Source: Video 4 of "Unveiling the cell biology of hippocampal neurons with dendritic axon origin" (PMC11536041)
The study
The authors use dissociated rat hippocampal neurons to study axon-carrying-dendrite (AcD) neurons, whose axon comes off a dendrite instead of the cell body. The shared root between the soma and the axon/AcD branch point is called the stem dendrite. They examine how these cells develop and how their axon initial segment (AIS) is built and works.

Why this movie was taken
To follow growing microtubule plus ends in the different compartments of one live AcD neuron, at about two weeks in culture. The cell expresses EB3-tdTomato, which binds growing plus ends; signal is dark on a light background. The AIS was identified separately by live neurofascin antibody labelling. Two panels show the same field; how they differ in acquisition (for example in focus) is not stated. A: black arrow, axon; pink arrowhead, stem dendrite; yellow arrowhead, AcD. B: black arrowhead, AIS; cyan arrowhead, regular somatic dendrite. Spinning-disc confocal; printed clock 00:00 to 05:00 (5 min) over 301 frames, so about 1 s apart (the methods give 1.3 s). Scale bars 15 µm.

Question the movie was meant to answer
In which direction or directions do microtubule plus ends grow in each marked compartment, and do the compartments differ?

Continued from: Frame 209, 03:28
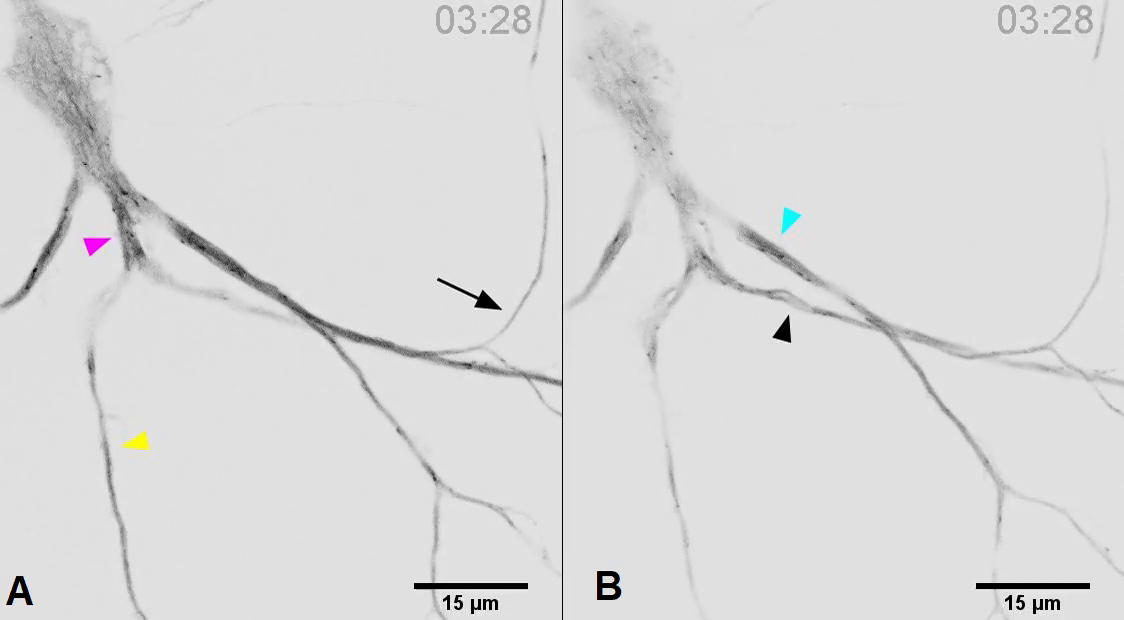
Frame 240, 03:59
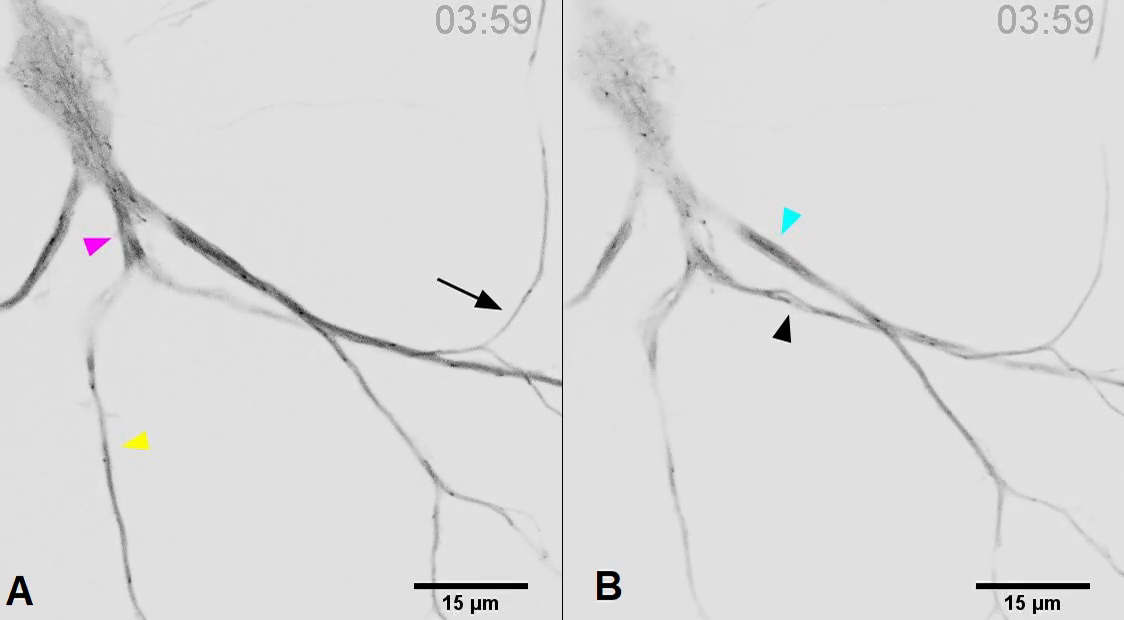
Microtubule growth in the stem dendrite falls to its lowest level so far. After a cluster of comets at the fork at about 03:32–03:38, few distinct ends remain in the soma half by 03:45–03:59, and the fork empties as well. The regular dendrite's EB3 contrast does not fall in step, so this is probably a real lull in growth, with ends having moved on or lost their caps and few replacing them.

The axon still receives ends. A comet just beyond the fork advances nearly 2 µm from about 03:40 to 03:54, at about 0.12 µm/s, away from the soma. In B the AIS also carries outward runs. A dim spot drifts the other way from about 03:35 along one strand beside the pale opening near the AIS marker, at only about 0.05 µm/s, so it is either a rare inward-growing end or a slowly moving EB3 accumulation.

In the web, an end grows more than 3 µm from the soma side to the free edge, where from 03:49 to 03:59 it hardly advances. The AcD keeps its outward runs, with one faint comet moving inward, and another regular dendrite's long inward run continues. Mixed dendrites thus persist through the stem's lull.

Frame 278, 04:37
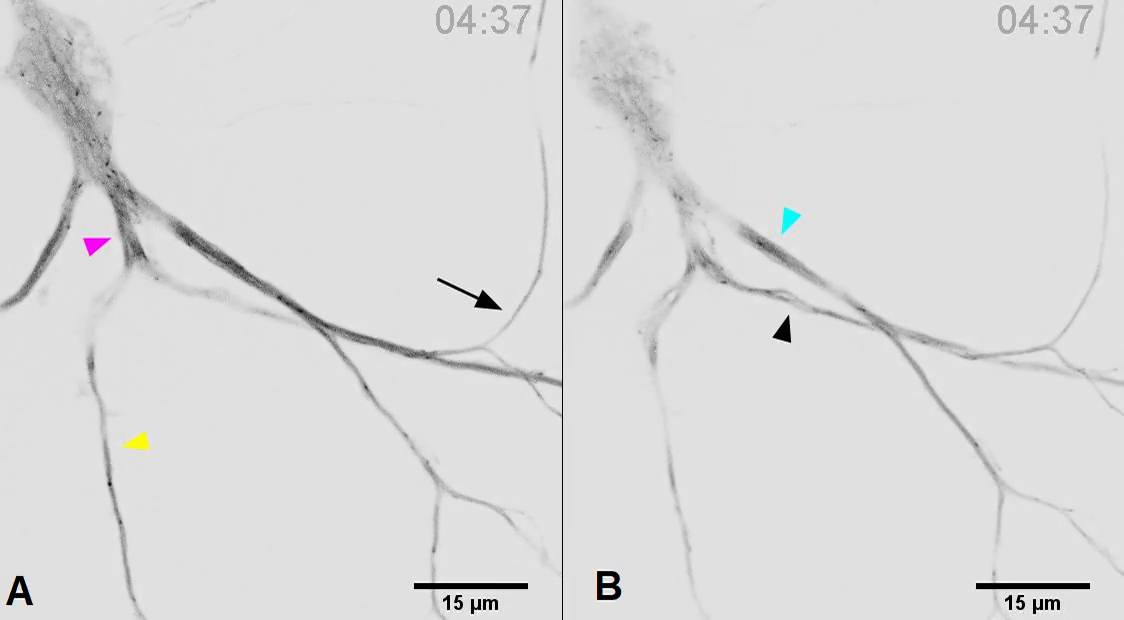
Growing ends return to the stem dendrite and move on toward the axon. EB3 comets reappear near its soma end by about 04:12 and advance outward. The strong punctum on the axon-facing side of the fork is itself moving: it comes down the stem from about 04:08 and advances toward the axon's entrance at about 0.1 µm/s through 04:37. Smaller spots ahead of it at the axon's base also move away from the soma. The bundle thus feeds the axon through this corner of the fork, with no sign of a lasting stop there.

The AIS carries another outward run in B from about 04:10.

In the proximal AcD, the punctum seen at 04:18–04:24 advances about 2 µm outward before it fades near 04:37. Farther out, several comets run outward, one of them continuously since about 04:01 at about 0.13 µm/s, so the outward shift between 03:59 and 04:37 reflects real growth, though perhaps of more than one end. Another AcD comet moves about 2 µm toward the fork at about 04:19–04:34. Dendritic growth therefore remains mixed but mostly outward.

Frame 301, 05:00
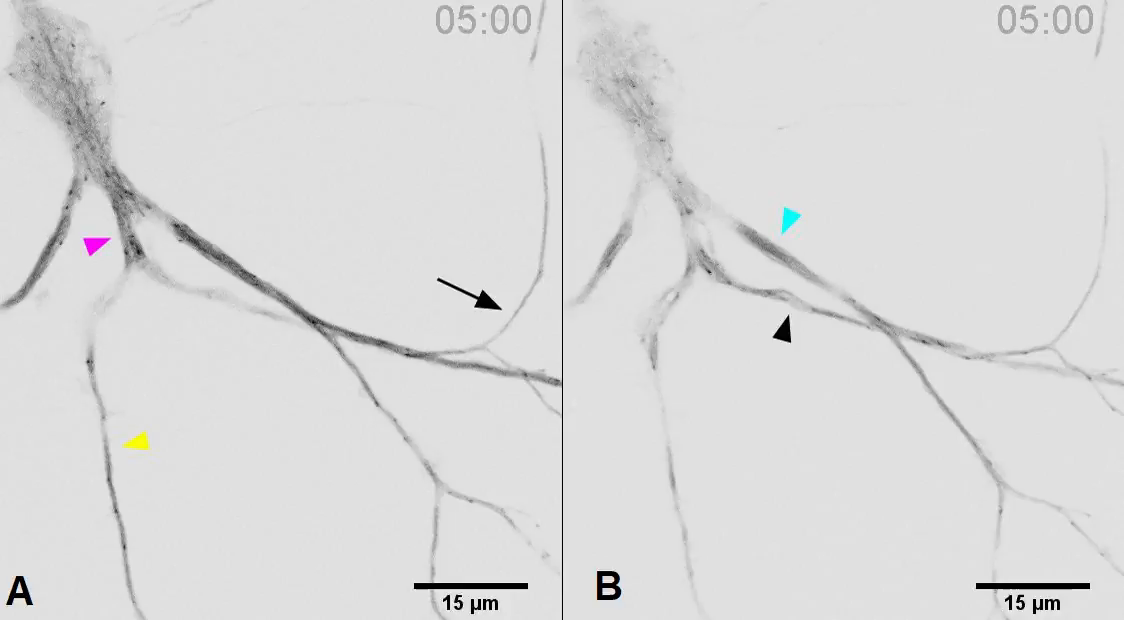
The stem dendrite closes with vigorous outward growth. Several EB3 comets descend its soma end and the web from 04:39, distinct spots gather at the fork by about 04:50, and B shows one comet move about 4 µm from the stem through the fork into the axon's base by 05:00. The AIS carries a further run of about 3 µm outward in the last 20 s. Ends in the web follow lines splaying away from the soma and slow at its edge.

In the AcD, two comets beyond the marked stretch keep growing outward, and a new punctum sharpens near the base by 05:00. In the regular dendrite, a comet moves about 2.5 µm toward the soma in the closing seconds, against outward ones.

Over five minutes, growing plus ends in this neuron's stem dendrite and AIS point almost only away from the soma, whereas the AcD and the regular dendrites combine mostly outward growth with a clear inward minority. The stem is thus axon-like in polarity although a dendrite also arises from it. EB3 reports only growing ends, so stable microtubules of the other orientation could still be present.

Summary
This neuron feeds its axon and AcD through one short stem dendrite, and EB3 shows that growth along this root runs outward. Comets move down the stem at about 0.11 µm/s by the printed clock, cross the fork and continue into the axon's base and AIS (for example 00:28–00:55, 03:40–03:54, 04:08–04:45 and 04:32–05:00). One end was followed over most of the stem (02:25–03:23), so some ends cross the root while others first appear within it. Growth fluctuates: ends in the stem's soma half are abundant around 01:10–01:15, 02:30–02:40 and 04:50–05:00 and sparse around 02:05–02:20 and 03:45–04:05. Contrast changes in the different compartments are only weakly related, so shared focus probably does not explain these swings. The AcD and regular dendrites carry comets in both directions. In the AcD, one end grew about 15 µm outward (00:44–03:23), and another briefly entered a side protrusion, paused at its tip and vanished (00:04–00:26).

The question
The movie answers it for this cell. Counting steady runs of at least 1.5 µm, the stem had 28 outward and 1 inward (00:57–01:25), and the AIS 32 outward and 1 doubtful, slow inward. The AcD had about 26 outward and 5 inward, the marked regular dendrite 38 and 8, and a second regular dendrite 27 and 6. The distal axon gave only 3 runs, all outward. The stem dendrite and AIS are thus almost uniformly plus-end-out, and the AcD is mixed like a regular dendrite. The non-AcD neuron in the same study, followed the same way, gave 55 outward and no inward runs in its AIS and 59 and 7 in its dendrite, so the AIS arising from a dendrite resembles one arising from the soma. One comet can contribute more than one run, crowding hides others, a few AcD runs may be chance links, and only one cell of each kind was followed, so the proportions are approximate. Speeds would be about a quarter lower at the 1.3 s interval in the methods. EB3 does not report stable microtubules, which in other hippocampal dendrites are mostly minus-end-out (PMC5746200).

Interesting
First, plus ends grow inward at the AcD base (00:34–01:10, 01:16–01:44 and 02:36–02:57), but almost none are seen continuing through the stem toward the soma. Inward-growing ends may lose their caps near the fork, perhaps because the stem's microtubules are bundled in parallel as in an axon. In the AIS, TRIM46 makes parallel bundles (PMC6839619). Fairly sure of the difference, unsure of the cause; mapping TRIM46 and stable microtubule polarity in the stem, and following comets at the AcD base in many cells, could test it.

Second, ends slow at the free edge of the web between the stem and regular dendrite (02:05–02:24, and in B 03:04–03:14, at about 0.04 µm/s), while one comet passed from the web's inner edge into the stem toward the soma. Microtubules may bridge the two roots. Moderately sure of the slowing, unsure of bridging; super-resolution tubulin imaging with 3D EB3 tracking could test it.

Third, the AIS has a small pale opening flanked by EB3 signal in B that persists through the movie, and the AcD base has a similar one. An organelle may split the microtubule bundle, or two processes may run side by side. Fairly sure of the feature, unsure of its identity; membrane, mitochondrial and tubulin labels, or electron microscopy, could distinguish these.

